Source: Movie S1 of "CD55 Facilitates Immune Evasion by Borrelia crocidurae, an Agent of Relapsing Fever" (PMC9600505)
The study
The authors look for human proteins that bind relapsing fever spirochetes, then test what one host protein, CD55 (a complement regulator present on the red blood cell surface), does in B. crocidurae infection, using cultured spirochetes, isolated red blood cells, and infected wild-type and CD55 knockout mice.

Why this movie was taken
It is the wild-type (C57BL/6) half of a pair; the companion movie shows blood from a CD55 knockout mouse. For the in vivo experiments, mice were injected intraperitoneally with 100,000 spirochetes. Blood for this movie was taken 7 days after infection, diluted at once in PBS, and viewed within 1 h of the draw. Imaging is dark-field: there is no fluorescent marker, and objects that scatter light appear bright on a black background. Single panel, with no labels. Frame interval, playback speed and scale are not given; the file contains many repeated frames.

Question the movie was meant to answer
In blood from an infected wild-type mouse, do spirochetes and red blood cells interact, and if so, how?

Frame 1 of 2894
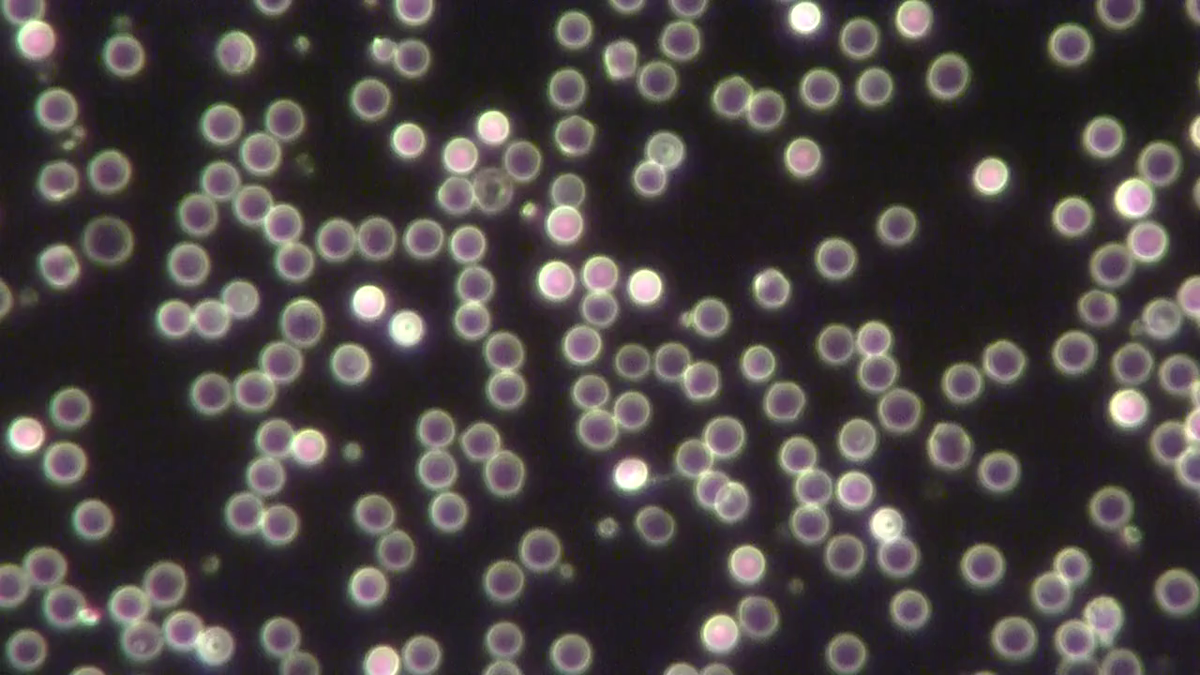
This is blood from a wild-type mouse seven days into *B. crocidurae* infection, diluted in PBS so the cells settle apart and any contact between spirochete and red cell can be seen. Red cells dominate. They scatter light mostly at their edges, giving a bright rim around a dim, haemoglobin-filled interior. The minority that glow throughout are probably rounder or denser cells, or cells at another focus. The small bodies between them are probably platelets or cell fragments, and one larger, granular cell may be a leukocyte.

The spirochete is a long, thin, wave-shaped cell that swims by rotating flagella enclosed in its periplasm, which drives waves along its body; the related *B. burgdorferi* is about 20 µm long and 0.3 µm wide [PMC7225975]. In other work, *B. crocidurae* causes red cells to form rosettes, which may help hide its antigens from antibody [PMC5243832]. Red cells carry CD55, which limits complement by speeding the decay of C3 convertases; the paired movies ask whether its loss changes these encounters.

Right now, most red cells lie singly or touch in pairs and short chains, which settling alone could produce, and I see no clear rosette around a bacterium. One brightly scattering red cell has a faint, slightly beaded thread that crosses a gap of about half a cell diameter to the nearest cell of a small group facing it. It could be a spirochete lying between the two red cells. Only movement can distinguish this from a membrane strand or debris.

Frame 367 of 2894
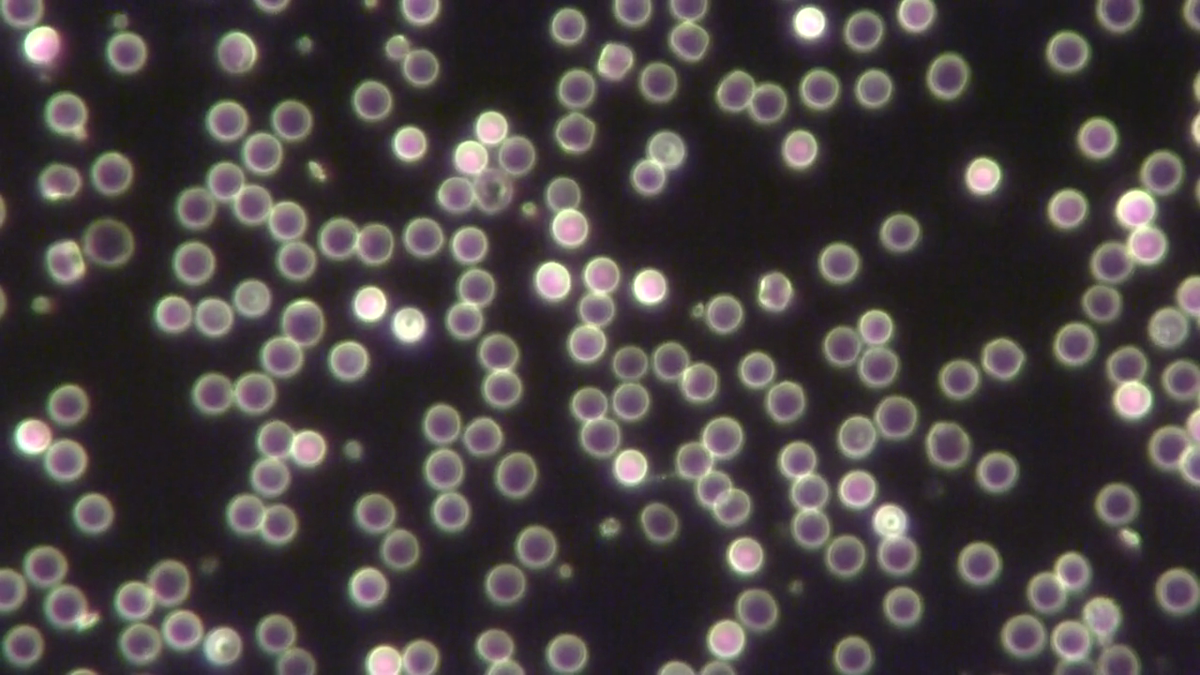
The red cells are mostly drifting and rocking in place, as expected for settled cells moved by Brownian motion and weak flow, and the spirochetes have not visibly gathered them. Some contacts are loose: one cell in a touching trio has moved away from its neighbour, and a small body beside another red cell now has a gap between them. This supports settling rather than firm adhesion for at least those contacts. A few red cells show a changed, folded-looking outline, probably because discs are tilting. Small bodies, probably platelets, turn from rounded to elongated as they tumble.

The bright, thread-bearing red cell drifts up against a neighbour on the side away from the thread, closing a gap of nearly half a cell diameter. Its distance to the upper cell of the facing group hardly changes, so there is no sign that the thread is pulling those two together. The thread persists across the gap between them, varying in brightness, and at moments breaks into a few evenly spaced bright beads. A wave-shaped cell seen in dark field would look like this, because its turns scatter unevenly, so a spirochete is now more likely than passing debris. A beaded membrane strand remains possible, and the thread does not swim.

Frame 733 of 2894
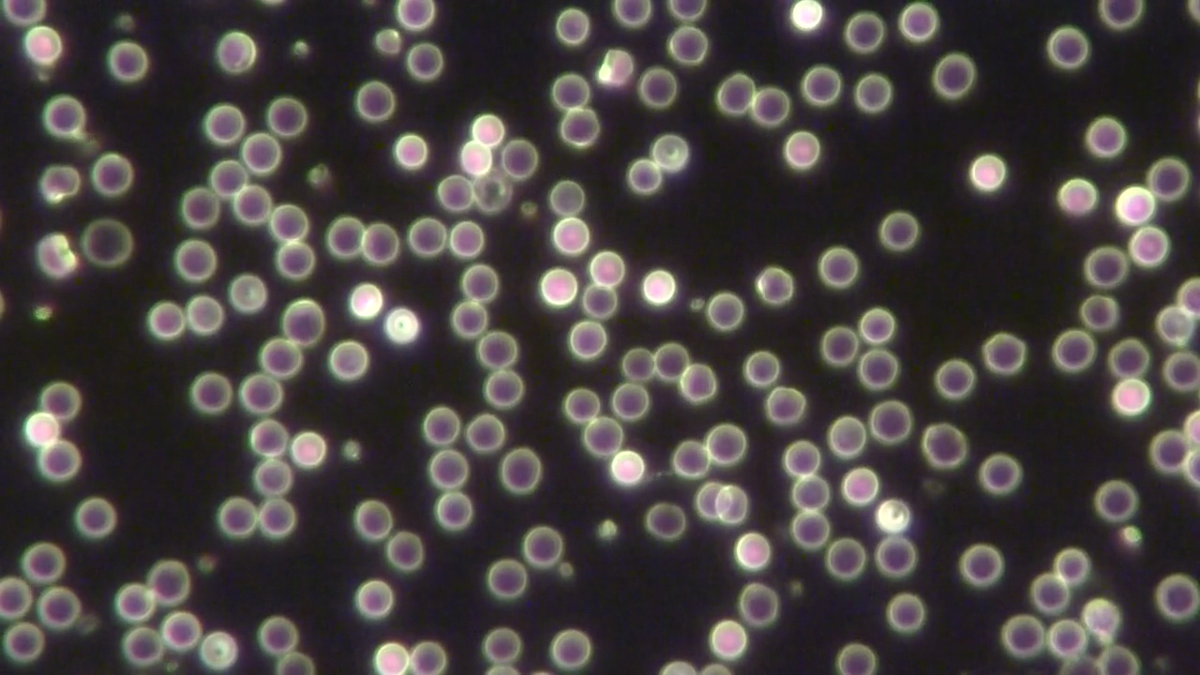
The red cells still show no rosette, but one rearrangement now occurs beside the thread. In the group facing the thread-bearing red cell, the middle cell leaves its upper neighbour and slides further over the lower cell, which it already partly overlapped. This happens early in the interval and the deep overlap lasts to its end. A motile spirochete could push a cell this way, but the thread runs to the lower edge of the upper cell, not to the pair that moves, and settling cells can also slide over one another.

The thread stays in place along that upper cell and keeps spanning the gap, brightening and fading and at times beading. The bright cell and the upper cell end no closer than they began. The evidence fits a filament lying between two red cells better than one pulling them together, and its identity as a spirochete remains probable only.

Elsewhere, red cells make and lose contacts without any visible thread: two near the upper edge now touch, and one at the left now bridges two others. Touching alone is therefore poor evidence of bacterial binding. The large granular cell, possibly a leukocyte, keeps the same red cell neighbours.

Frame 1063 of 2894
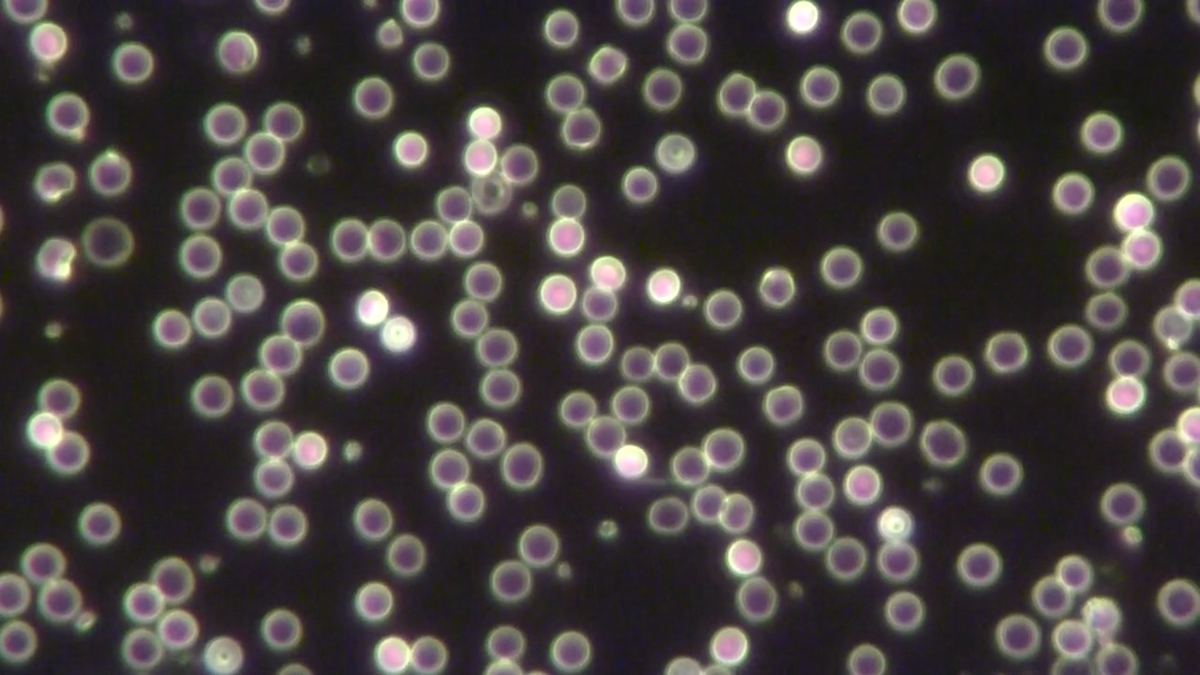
The red cells remain loosely associated, and the deep overlap in the facing group is now easing. The middle cell stayed over its lower neighbour for most of the interval, then the two began to slide apart late, though they still overlap by about a third of a cell diameter at the end. Such easy sliding argues against firm bonding between these two membranes. It fits discs slipping over each other, although a moving spirochete could also have nudged them. The middle cell is also closing on the lone cell below it.

The thread still runs from the same bright red cell to the lower edge of the upper facing cell. The bright cell has shifted upward by about a fifth of a diameter, but the thread has not risen with it, so it now meets the bright cell lower on its rim. The filament therefore does not behave as if fixed to one point on the bright cell. The two cells it spans come only slightly closer, and I see no swimming.

Elsewhere contacts form and break without a thread: two strongly scattering cells come together, while a pale cell separates from its neighbour. Near the top, a bright, folded-looking cell becomes an ordinary rim-lit disc, probably by turning over, so its brightness came at least partly from orientation.

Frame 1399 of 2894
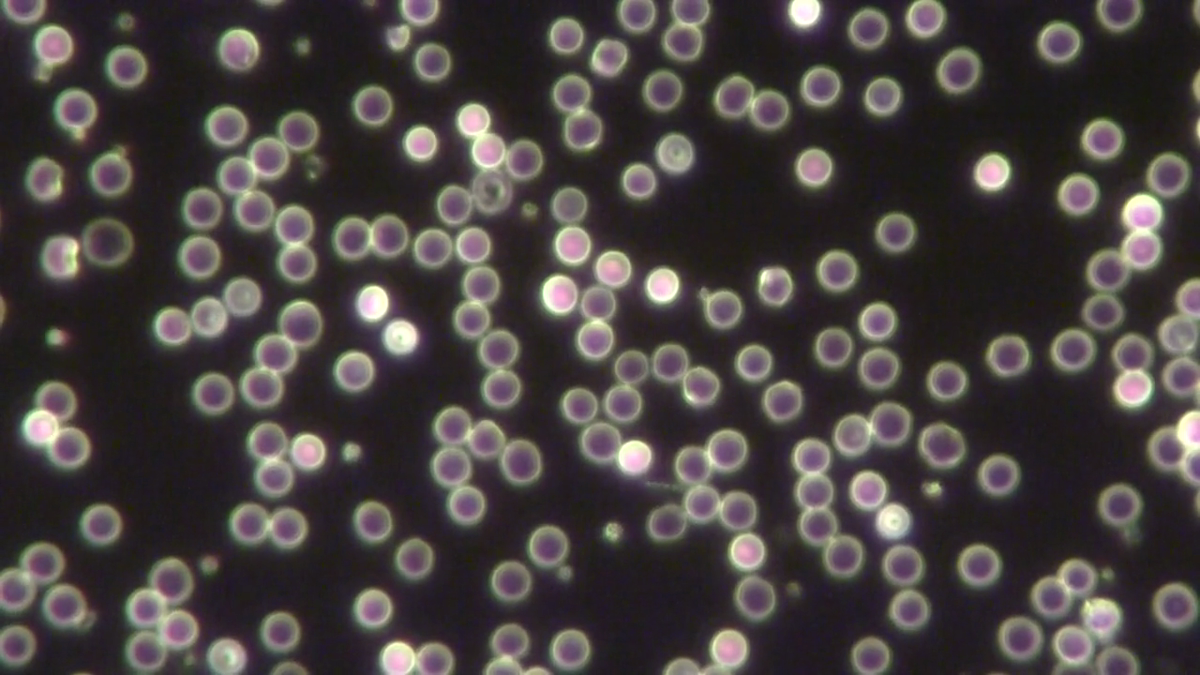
The thread-bearing red cell swings upward round the neighbour it overlaps, turning about 20° while staying in contact. That neighbour slips away from the two cells above it early in the interval, opening a small gap. The thread does not follow the swing: it stays beside the upper and middle cells of the facing group and now meets the bright cell's lower edge. In the facing group, the middle cell draws away from its lower neighbour until the two only touch, meets the lone cell below and sits slightly nearer the thread's origin. A tethering spirochete could produce this, but the approach is small enough for drift, so I would not call it pulling. The thread's evenly spaced beads fit the turns of a spirochete, though nothing here is swimming.

Elsewhere red cells behave as unbonded, settled discs. The two strongly scattering cells that had come together separate again, and an overlapping pair slides edge to edge, while one cell in a short row meets the column below it. A small body, probably a platelet, now touches a red cell, so not every attached particle need be bacterial. No rosette has formed, leaving the thread the only candidate spirochete contact.

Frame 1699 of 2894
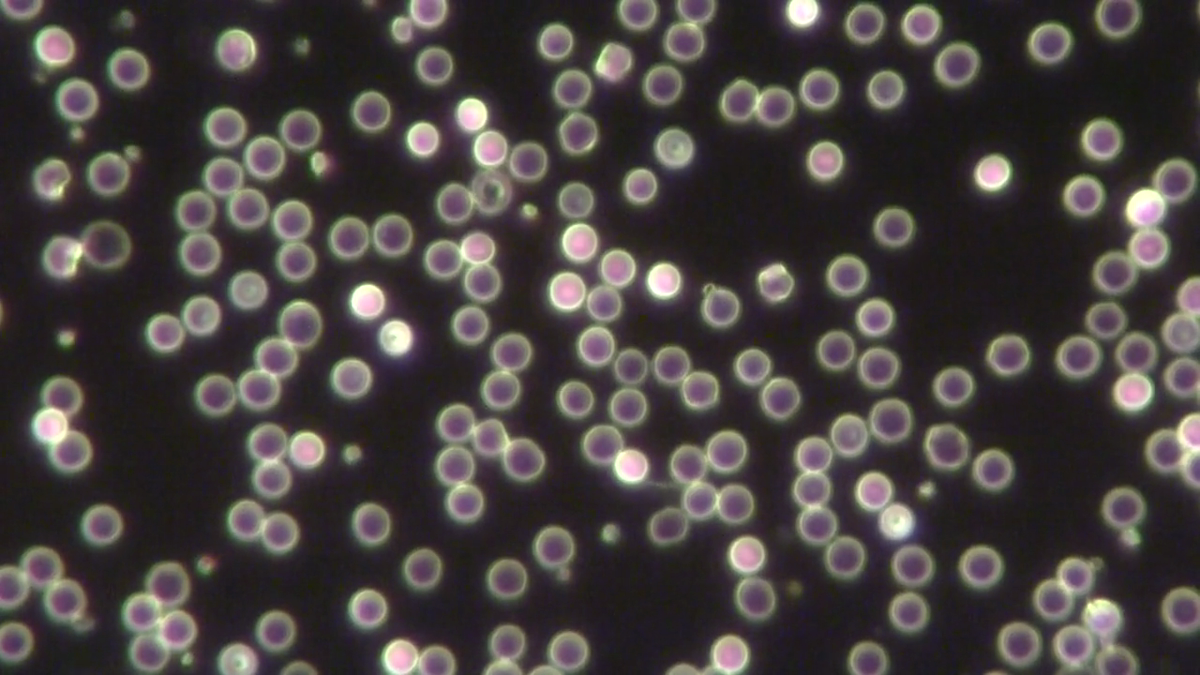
The thread-bearing red cell swings back down round its overlapped partner late in the interval, ending slightly nearer the middle cell of the facing group. The partner barely moves, so the pair pivots rather than drifting as a unit. A spirochete tethering the red cells could bias such a turn, but the displacement is only at the upper end of what untethered cells show, so pulling remains unproven.

The thread runs from the bright cell's lower edge to the notch between the upper and middle facing cells. It shows clear rows of bright beads, about a fifth of a red cell diameter apart, whose positions and brightness change within a few frames. A wave-shaped, flexing or rolling spirochete would look like this, whereas fixed debris would not. The filament as a whole stays where it is, so there is no swimming, and the facing cells stay in contact without being drawn into a rosette.

Elsewhere the red cells keep exchanging contacts with no visible bacterium. Two pairs part, and a pale cell leaves its neighbour. One disc comes to overlap its neighbour and scatters more strongly from its centre, probably because it tilts or rides higher. A small body, probably a platelet, detaches from one red cell, whereas another stays at a red cell's edge, so these small bodies vary in how firmly they associate.

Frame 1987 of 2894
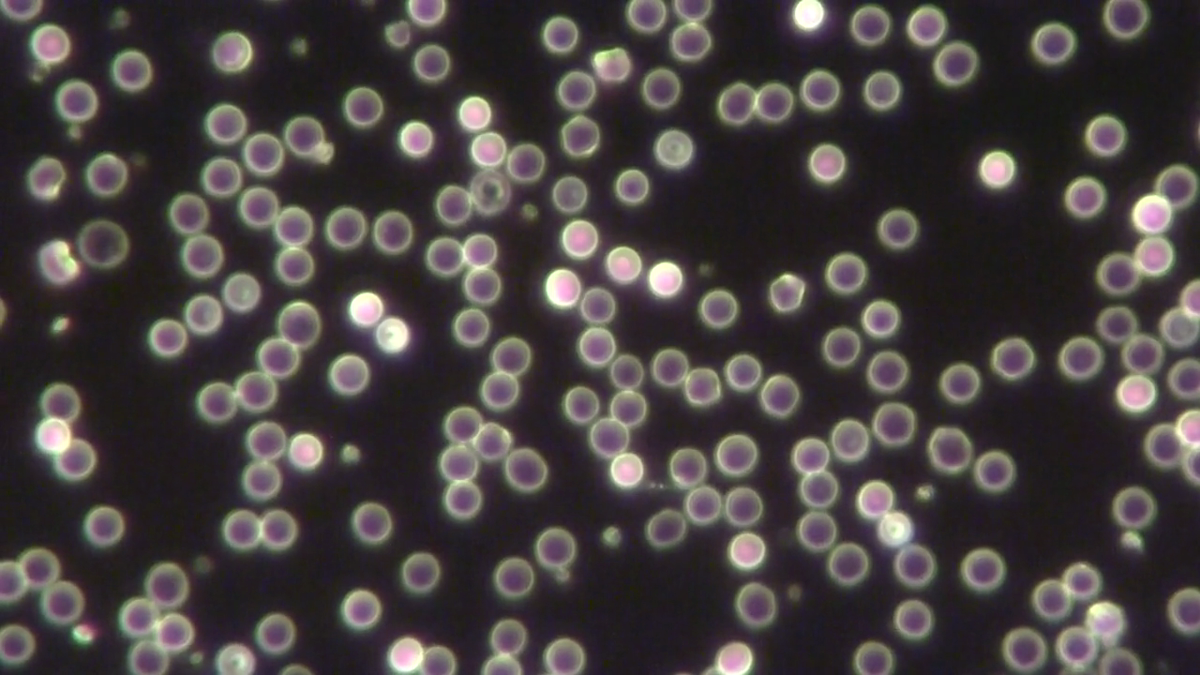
The thread-bearing red cell keeps turning the same way round its overlapped partner, a further 25° or so, which carries it beneath the partner and away from the middle cell of the facing group. The pivot is now leading away from the facing cells, which weakens the idea that a tether was drawing them together; a slow turn around a touching neighbour fits drift or thermal rocking. The thread still spans the gap throughout, meeting the lower edge of the upper facing cell. Towards the end it is again a short row of bright dots, as when the turns of a spirochete scatter light unevenly. That favours a spirochete, but a beaded membrane strand could look the same, and the filament does not swim. In the facing group, the top cell parts from its right-hand neighbour.

Elsewhere, the two strongly scattering cells meet again without a visible thread. A tumbling small body, probably a platelet, settles against a red cell late on, while another appears to leave its red cell's edge. No rosette has formed.

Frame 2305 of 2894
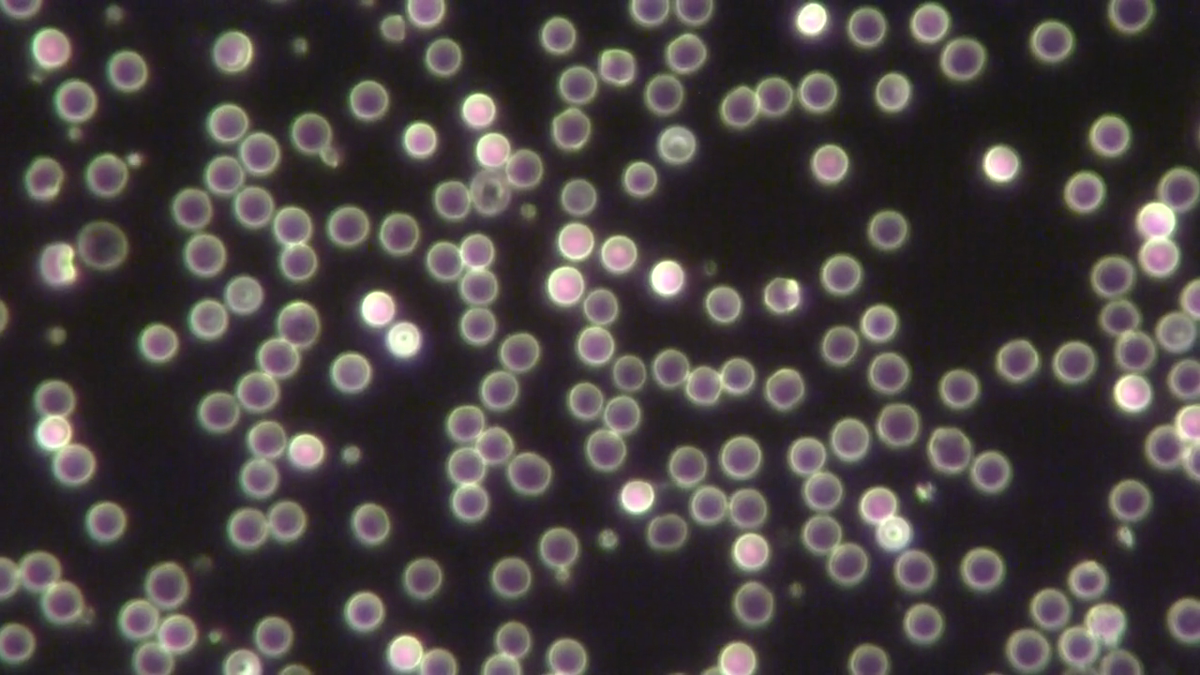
The thread-bearing red cell now breaks away from the partner it had overlapped. The two slide to edge contact early, then a gap opens and widens, with the bright cell travelling about three-quarters of a cell diameter while the partner follows only partway. It ends close to the single cell below and nearer the middle cell of the facing group. This exceeds the shift of nearly every other cell in the field, so something beyond ordinary jostling may be acting, though weak contact and local drift could also free it.

The move runs largely across the thread's direction, and the thread does not go with it. The filament stays along the lower edge of the upper facing cell while the bright cell slides past its end, so that it now meets the bright cell's upper rim instead of its lower one. A spirochete swimming with the bright cell as cargo should have moved too, so that explanation loses support; the filament looks held by the upper facing cell, or by the glass beside it, and free to slip along the bright cell. Its exposed length shortens and it dims late on, but it still bridges the gap.

The facing cells are not gathered into a rosette. Elsewhere, one disc slides over its neighbour without a thread, and a folded-looking cell now appears as an ordinary disc, probably after tilting.

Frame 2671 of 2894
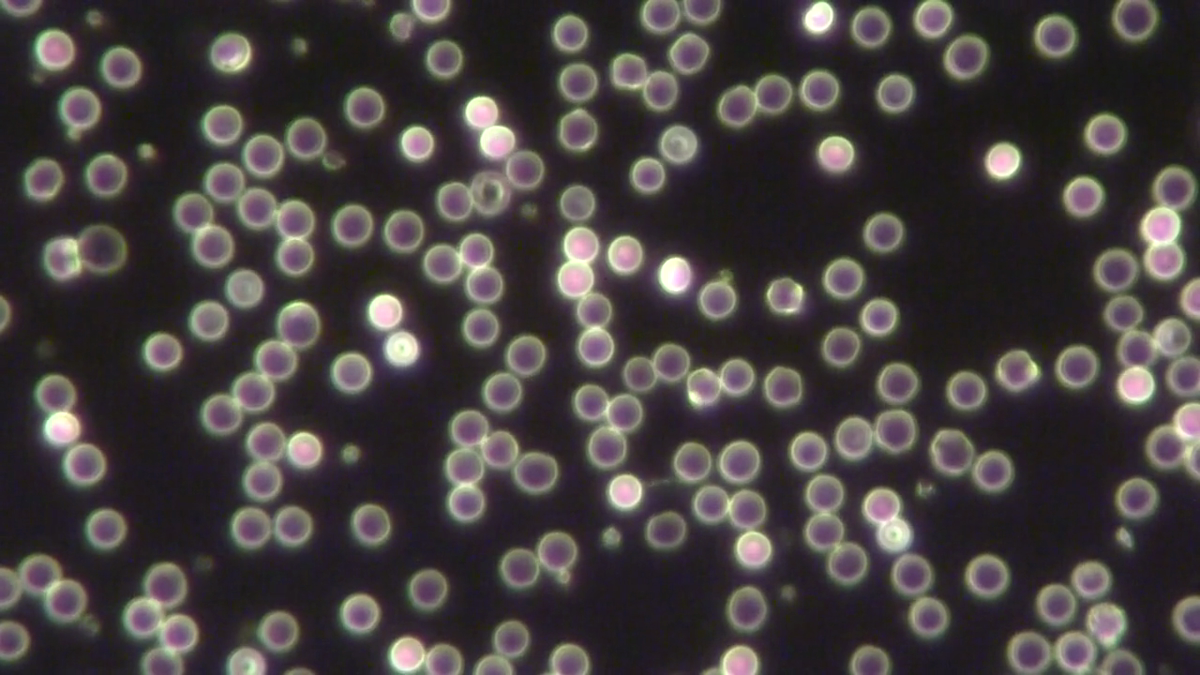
The thread-bearing red cell backs away from the facing group, mostly from the middle of the interval on, widening the gap by roughly a third of a cell diameter while its neighbours barely move. In doing so it drifts part of the way back toward the partner it had left. The thread is not broken or dragged by this: it stays along the lower edge of the upper facing cell, pointing between the upper and middle cells, and more of it is exposed as the gap widens. The upper facing cell does not follow, so the filament is not acting as a tight tether. A spirochete longer than the gap, partly hidden against one or both red cells and slipping along the bright one, would fit. Bright beads appear, shift and fade along it within a few frames, which supports a wave-shaped bacterium, although the filament as a whole does not swim.

Elsewhere, two strongly scattering cells close up to head a short column of four, with no visible thread between them. Two discs become folded-looking, probably by tilting. Small bodies, probably platelets, leave some red cells and meet others. There is still no rosette.

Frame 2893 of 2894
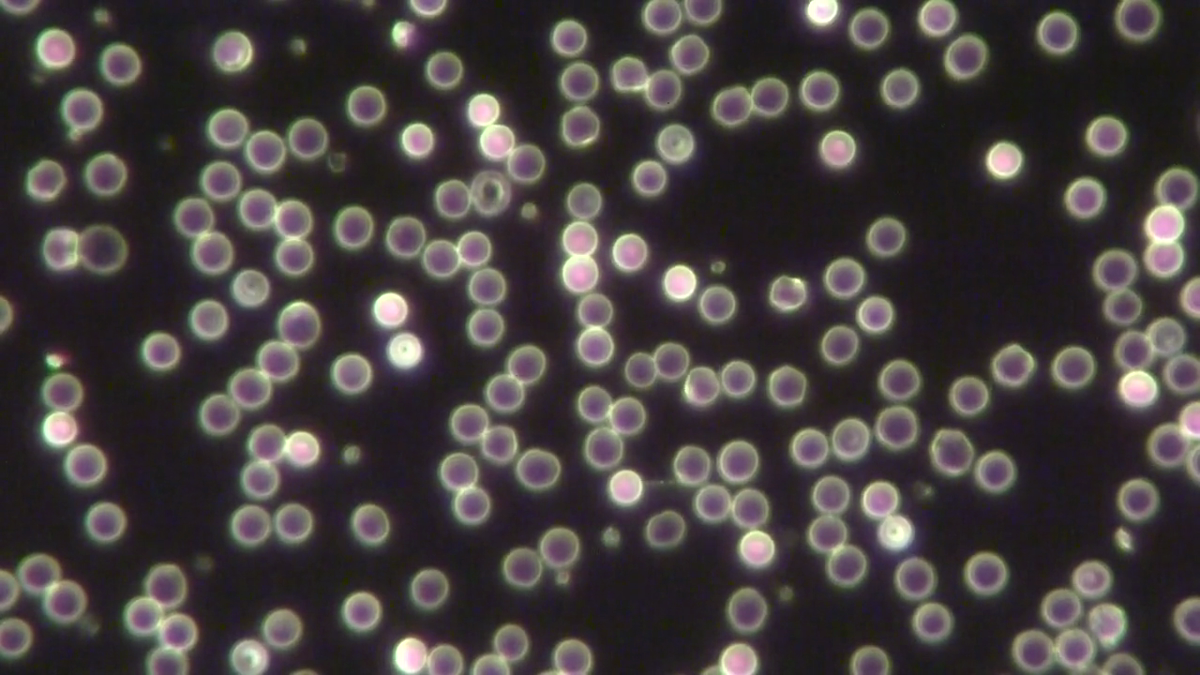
The thread-bearing red cell keeps its contact with the filament to the end, and its retreat from the facing group has stopped. The thread still runs to the lower edge of the upper facing cell, toward the notch with the middle cell, at nearly unchanged distance, while its visible beads come and go. That persistence, with the bead pattern, favours a spirochete held against the red cells over a chance encounter. The filament stays in place rather than swimming, a beaded membrane strand is still possible, and nothing here shows how such a bond would form.

Elsewhere, red cells behave as unbonded discs. Two discs close to contact, while a gap gradually opens within a small cluster. A small body, probably a platelet, leaves one red cell, and another brightens near the end of a column, probably by coming into focus. Folded-looking cells regain ordinary outlines.

Over the whole movie, no rosette forms. The one candidate attachment lasts throughout and bridges two red cells without drawing them together, and a single field cannot show whether CD55 matters.

